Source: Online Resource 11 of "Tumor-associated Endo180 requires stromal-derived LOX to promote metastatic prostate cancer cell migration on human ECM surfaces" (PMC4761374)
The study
The authors culture human metastatic prostate cancer cell lines on different surfaces (plastic, rat-tail type I collagen, and matrix laid down by human fibroblasts or osteoblasts) and ask how the surface, the collagen receptor Endo180 and the collagen-crosslinking enzyme LOX affect cell movement.

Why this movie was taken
It is one of twelve comparing three cell lines on four surfaces. It shows VCaP cells, a line from a vertebral metastasis, seeded on matrix made over 10 days by primary human bone osteoblasts, which were then removed. No knockdown or inhibitor is mentioned for this movie. Single panel, greyscale transmitted light, no fluorescent marker. Cells were left to adhere before filming. The caption gives 2 frames per hour for 24 h, played at 6 frames/s; this file has only 22 frames, so the real interval or span is uncertain. No clock or scale bar is visible in the first and last frames.

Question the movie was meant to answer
What shapes do the cells take on this matrix, do they move in groups or singly, and how much do they move?

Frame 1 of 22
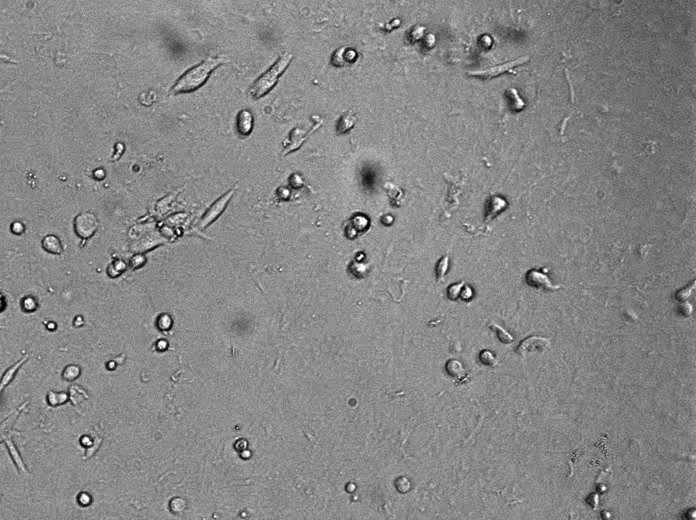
VCaP cells, prostate cancer cells from a vertebral metastasis, are resting on collagen-rich matrix that bone osteoblasts laid down before being removed, so the cells meet a bone-like surface without live bone cells. In other systems, cells grip such matrix through integrins, pull on it with actomyosin and move if adhesions form at the front and release at the back. Endo180 binds and internalises collagen, while LOX crosslinks it and usually stiffens it. Nothing is perturbed here, so the movie tests what this matrix alone does to cell shape, grouping and movement.

At the start the population is sparse and mixed. Many cells are round and refractile, alone or in pairs, so they are weakly spread, though some could be dividing or dying. A minority have flattened into spindles or teardrops with tapered ends, which shows firmer, polarised adhesion. Several spindles lie roughly parallel even when well apart, perhaps guided by aligned fibrils; the faint threads between cells are probably matrix or remnants of the osteoblasts. A few spindles could even be osteoblasts that survived removal, since nothing labels cell identity. One loose cluster mixes round and elongated cells, but most cells stand apart. One frame cannot show whether any are migrating.

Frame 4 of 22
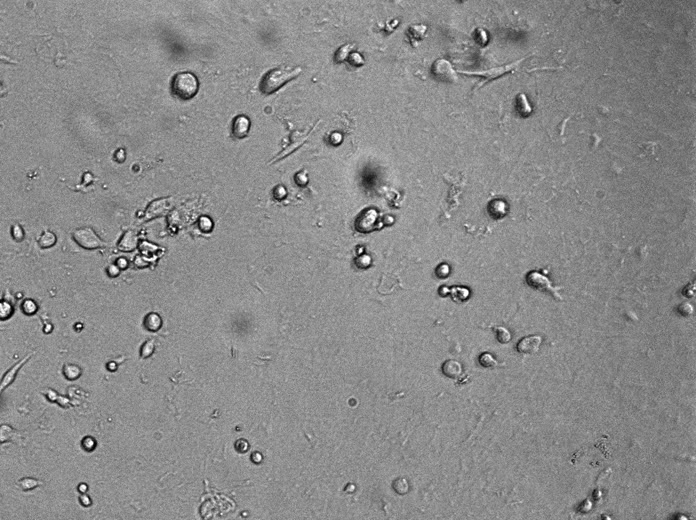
The cells are switching between gripping the matrix and letting go, with far more shape change than travel. The large spindle in the upper left holds its form for two frames, retracts to a round body with a short tail, then rounds completely without leaving its place. The spindle beside the cluster is replaced by a round cell between the last two frames, and a small one right of centre rounds up too. This fits adhesion release with actomyosin contraction; mitotic rounding is possible, especially for the large cell, and a cleavage would settle it. The spindles' firm adhesion, noted earlier, was therefore often short-lived.

The reverse also occurs: a round cell left of the field's middle becomes a small spindle, and the thin spindle at upper right puts out a side process. Movement is mostly single and short: one cell leaves its partner and reaches that spindle's tip. The cluster rearranges internally but does not advance as a group.

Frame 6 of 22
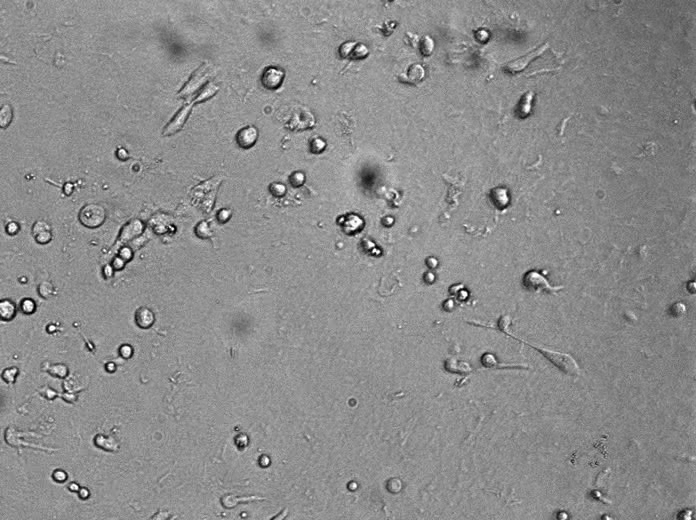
The large cell that rounded up earlier now proves to have been in mitosis: it cleaves into three lobes, and by this frame all three have respread as slender, roughly parallel spindles. No neighbour was close enough to supply the third cell, so this was probably a tripolar division, as happens in cancer cells with extra centrosomes; chromosomes cannot be seen. The earlier note's preference for simple adhesion release was therefore wrong for this cell. The daughters regain polarised grip within about a frame, so the matrix supports quick re-adhesion.

Elsewhere, cells still swap shapes. Its spindle-shaped neighbour rounds up and turns refractile, perhaps also for mitosis, while the spindle left of the cluster becomes a flat disc, losing polarity without letting go. Right of centre, an oval cell meets a partner, then becomes a long spindle trailing a thin process past it, while a nearby round cell sends out a straight protrusion. The cluster loosens at its right end but does not advance together; displacement remains mostly short and individual.

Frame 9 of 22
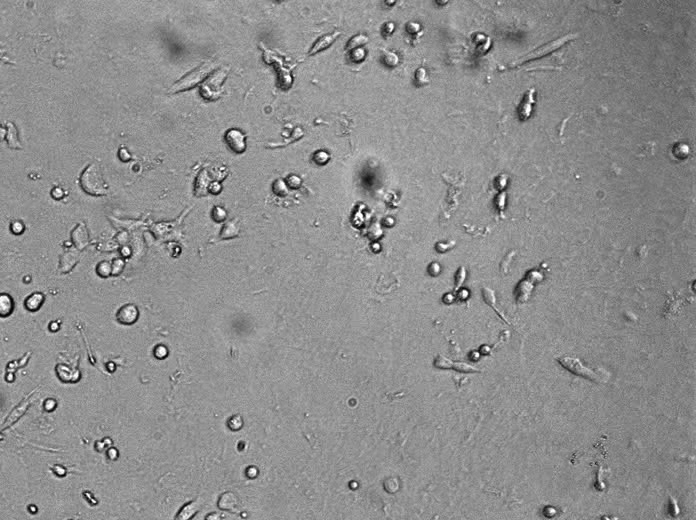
The cells keep dividing as well as changing grip. Right of centre, the round cell that had put out a straight protrusion withdraws it, becomes two bodies and by this frame is a touching pair of small spheres, probably an ordinary two-way division, unless the protrusion was a second, flattened cell. Its flat neighbour elongates into two cells pinched end to end without turning refractile, so it divided while still spread or had hidden another cell.

The round neighbour of the earlier tripolar division is probably completing mitosis too: it breaks into several lobes, then tapered cells emerge, one moving a short way off while still joined by a thin thread. Vigorous blebbing remains possible. The earlier trio first lengthens in parallel, then its lower member retracts toward its sisters, so new adhesion is quickly lost.

The long spindle's tether to its partner is gone by this frame; it shifts away while the partner becomes a small, tailed spindle, which fits rear release followed by single-cell movement. The cluster extends arms and seems to gain a cell on its left, but rearranges rather than advancing. A refractile central cell stretches into a lobed chain and contracts within about a frame, without net travel; strong cortical contraction or early death could explain this.

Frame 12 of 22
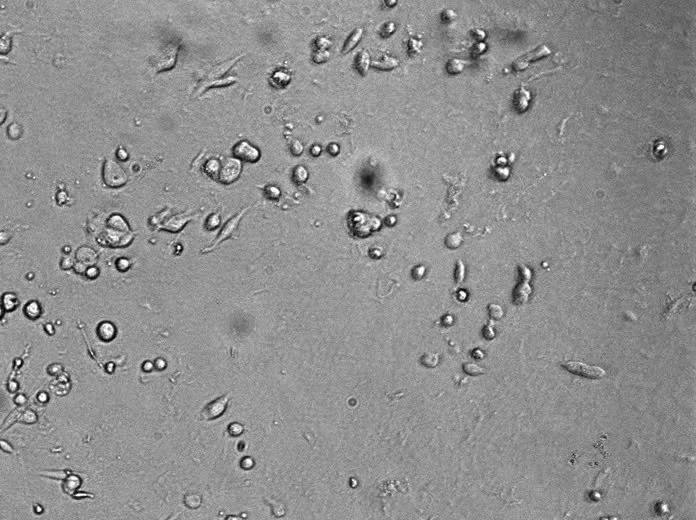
Two round cells now complete ordinary two-way divisions: one just above the central refractile group and another in the open area below the loose cluster each pinch into a joined pair of small spheres, then separate. Some rounding is thus clearly mitotic, and both pairs are still unspread. A larger refractile cell elongates and constricts but ends broadly two-lobed, so it has not visibly divided.

Motility stays individual. One of the three tripolar daughters leaves its sisters, and what is probably a single spindle from the lower edge contracts, then travels several cell lengths upward and regains a tapered shape. The loose cluster breaks into smaller groups as cells pile up or round, suggesting weak or unstable cohesion. Beside it, a triangular cell becomes a long spindle, while the tailed spindle right of centre retracts and rounds.

The main body left by the presumed second division in the tripolar group stays round and blebbing, so my earlier mitotic reading is less secure; blebbing or early death now looks at least as likely.

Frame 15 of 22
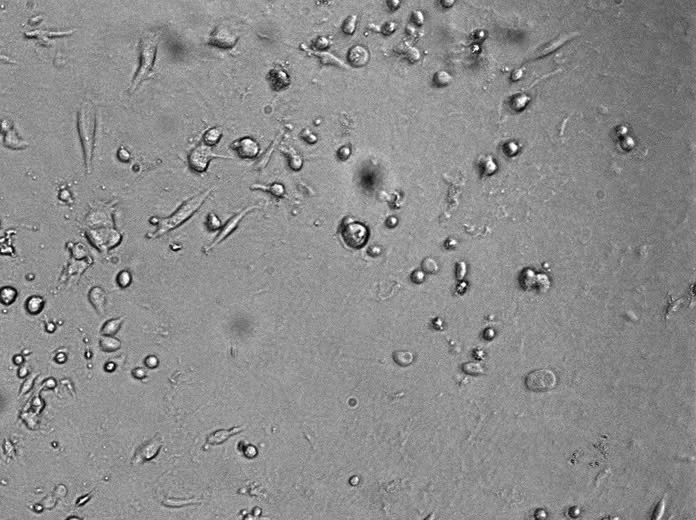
The matrix still supports quick switches between rounding, division and polarised grip. The large round cell below the loose cluster breaks into a clover of lobes, and by this frame two teardrop cells lie in its place, with no third seen. This may be a multipolar cleavage in which some lobes merged back, though chromosomes are unseen. At far right a round cell splits into two small joined spheres, a clear two-way division. The refractile two-lobed cell between the cluster and the tripolar group instead loses its waist and becomes one round body: cytokinesis failed, or the waist was only cortical contraction. The two earlier daughter pairs remain mostly round, so re-adhesion after division is uneven.

Single cells travel further than the groups. The spindle that came up from the lower edge turns back and covers about two of its own lengths, flattening and re-tapering on the way. The broad teardrop cell above the cluster leaves its small round neighbour and becomes a long spindle. The lone spindle at lower right flattens into a disc and shifts sideways, keeping its spread contact. Cluster cells link briefly into a chain, then separate.

The blebbing cell beside the tripolar group is now dark and granular, favouring death over my earlier mitotic reading. The central refractile cell spreads, then rounds without dividing, so early death looks less likely there.

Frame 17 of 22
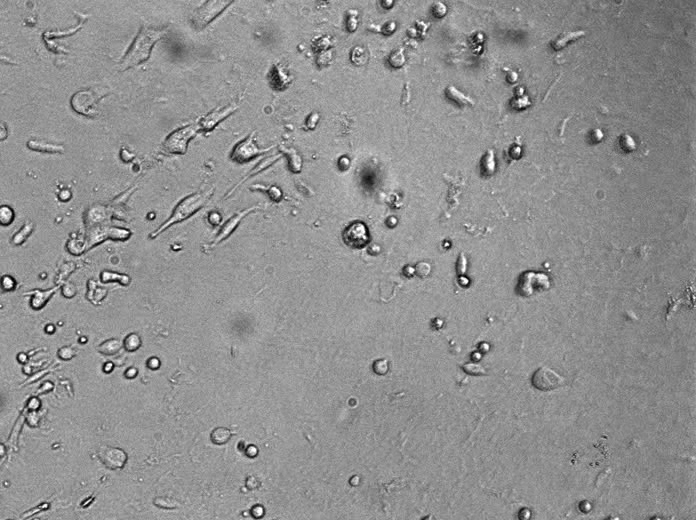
The population keeps remodelling its adhesions, and the strongest change is renewed spreading along a shared axis. Beside the pair of long spindles, a broad cell and its round neighbour become an end-to-end streak within one frame, while the next round cell, the one that had lost its waist, flattens and sends out processes. They extend roughly parallel to the existing spindles, strengthening the case for guidance by aligned matrix, though fibrils are not resolved and neighbours could also steer them.

Division also continues: below the loose cluster, a small round refractile cell stretches into a waisted dumbbell, as in late cleavage, though its two halves are not yet apart. The joined pair at far right separates but stays round.

Polarity remains reversible. The long spindle above the loose cluster shortens into a disc within a frame, shifts upward and by now is lopsided. Two spindles near the lower edge also round while staying flat, so they lose direction without fully detaching. The disc-shaped cell at lower right regains a tapered end. Cluster cells extend and reconnect, without collective advance. The central refractile cell makes a brief bleb and remains undivided; its darker, granular look makes death plausible again.

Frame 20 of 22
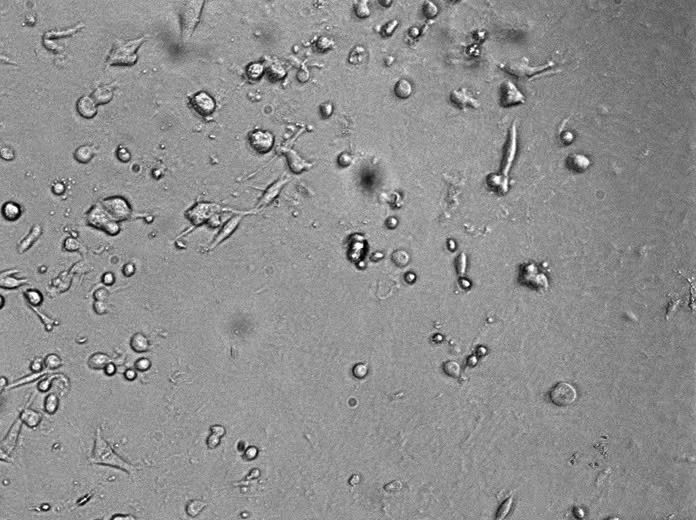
The main new outcome is division. The dumbbell below the left cluster resolves into two small round cells that move apart, and one of the lower-edge spindles that had flattened and lost its taper develops a cleft and by this frame is two joined cells. That second loss of polarity was therefore probably a prelude to mitosis, reached without the strongly refractile rounding seen elsewhere.

The cells also make and drop contacts within a few frames, so the shared elongation seen earlier proves short-lived. The end-to-end pair pulls apart: the upper cell slides toward the granular blebbing cell while a thin process still links it to its partner, then the process is gone and both cells round up. The lower one is now very refractile, so mitotic entry is possible. Its flattened neighbour also rounds.

Gripping continues elsewhere. The flat cell near the lower left becomes a spindle, then a thin triangle with several pointed tips, probably competing fronts. At right, two cells meet end to end and one lengthens into a straight, steep spindle, at an angle that limits my matrix-guidance reading to local patches. The left cluster draws in its arms and compacts in place, without collective advance. The central refractile cell elongates and becomes more irregular without dividing, which favours death.

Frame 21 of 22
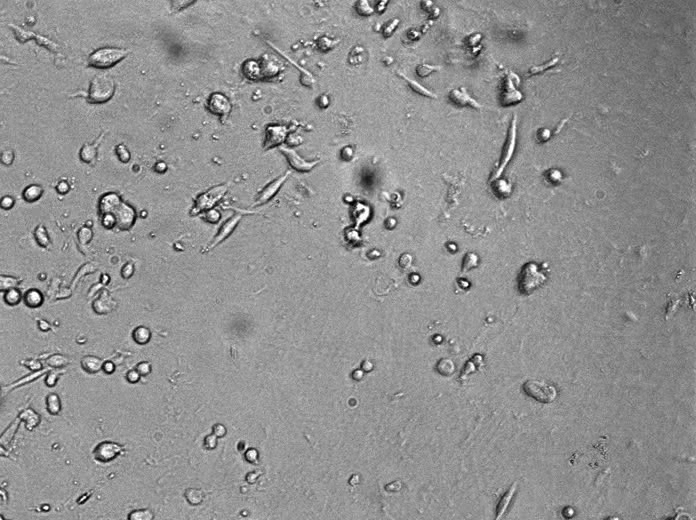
Cells are still proliferating and regripping the matrix. The isolated round cell in the open area below centre has become two small touching spheres, a clear two-way division. To the upper right of the parallel spindles, another round cell gives way to a long spindle and a teardrop. This is probably division with fast respreading, though the cleavage fell between frames and one cell could have arrived from nearby.

Beside the granular blebbing cell, a teardrop throws out a thin straight process several cell bodies long, faster than its body moves. Elsewhere polarity collapses: the lower-left triangle draws in its points and becomes a compact body, while the large disc at lower right shifts sideways and lengthens.

The two refractile cells near the parallel spindles show no clear cleavage; one has shrunk with a short tail and the other is angular against its neighbour, so mitotic entry is less secure. The central refractile cell again stretches into lobes joined by a neck, which suggests repeated contraction, although death or late cleavage remains possible.

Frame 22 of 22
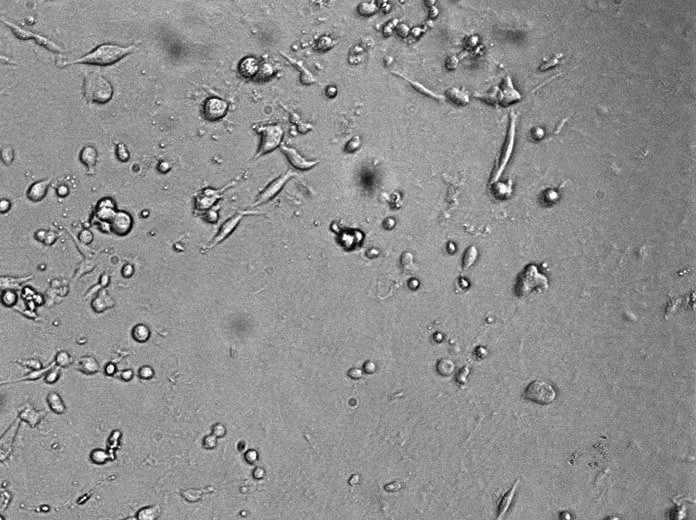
The cells end the movie still regripping the matrix one by one, and contacts form mainly where neighbours extend into each other. At upper right, a blocky mass opens into a triangular cell with a teardrop beside it, while the nearby spindle lengthens to reach an oval cell. They form a loose chain, but nothing shows it moving as a unit. The steep spindle and its round partner hold their places.

Near the parallel spindles, an angular cell spreads into a triangle with long points, and the upper-left spindle lengthens. The teardrop's long process has already shortened, so that protrusion was exploratory. The lower-left compact cell becomes refractile and lobed, as does one round cell at far left; blebbing, division or death could explain either.

The central refractile cell pulls its lobes back together, so its neck was contraction rather than completed cleavage. Overall, these VCaP cells remain mixed round and elongated, moving mostly singly and briefly, with shape change exceeding travel.

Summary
VCaP cells on osteoblast-laid matrix repeatedly grip it, polarise, let go and divide, mostly as individuals. In other systems this cycle runs on integrin adhesion and actomyosin contraction; neither is visible here, nor are Endo180 or LOX. The interval is about 30 min by the caption's rate, or just over 1 h if 22 frames span 24 h.

At frame 1, sparse round cells outnumber spindles and teardrops. By frame 6, a large cell that had rounded up has become three spindles, probably a tripolar division. Two-way divisions then recur: probably one by frame 9, two by frame 12, one by frame 15, two by frame 20 and one at frame 21. Between frames 9 and 12 the loose cluster breaks up. By frame 15, a clover-lobed cell has left two teardrops, while another cell that had formed a waist is a single body again. Shared elongation around frame 17 is lost by frame 20. At frame 22 the population is still mixed, with new contacts between neighbours.

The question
Largely answered by eye, but not in speed. The cells have no single shape: round, teardrop, spindle and flat forms coexist in frames 1, 6, 15 and 22, and many individuals switch between them. They move mainly singly. Pairs, chains and clusters form, but they rearrange or compact without visibly advancing together (frames 6, 15, 20 and 22). Most displacement is short. The clearest exception is probably one cell that leaves the lower edge after frame 10, moves more than one spindle length per frame until frame 12, then turns back; by frame 17 its path is five to six of its own lengths but its net shift only two to three. Shape change exceeds travel for most cells.

In the authors' movie of the same line on plastic, many cells lie in flat islands that broaden; no such sheet forms here. Slender spindles also appear in their VCaP movies on collagen and on fibroblast matrix, so that shape is not special to osteoblast matrix. With one field per surface, this comparison is suggestive and cannot show cause.

Speed cannot be stated without a scale bar and a certain interval. Large changes between frames make some identities uncertain, and a few spindles could be leftover osteoblasts.

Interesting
1. Irregular division. One rounded cell gives three spindles by frame 6. Another forms a clover at frame 14 but leaves only two cells, and a third forms a waist at frame 11 that is gone by frame 15. Multipolar spindles and failed cytokinesis could explain these; in other cells, p53 loss or mutation raises multipolar mitosis after genome doubling (PMC3208627). I am fairly confident of the first case and less of the others, since cortical contraction can mimic lobes. Labelled histones and centrosomes, with faster imaging and daughter tracking, would test it.

2. Uneven re-adhesion after division. The three tripolar daughters respread within about a frame, as do the clover's two cells, whereas pairs born by frames 12, 15 and 20 stay mostly round to the end. Cell size, local matrix or daughter viability could decide this. Confidence is moderate, from few divisions; image labelled collagen and focal adhesions alongside a death marker.

3. Prolonged contraction without division. The central refractile cell or cells lobe and round repeatedly from about frame 5 to 22. Slow death, stalled mitosis or cortical hypercontractility could explain it; that it persists is clear, but the cause is not, and more than one cell may be involved. Use caspase and DNA reporters, then ROCK or myosin inhibition.

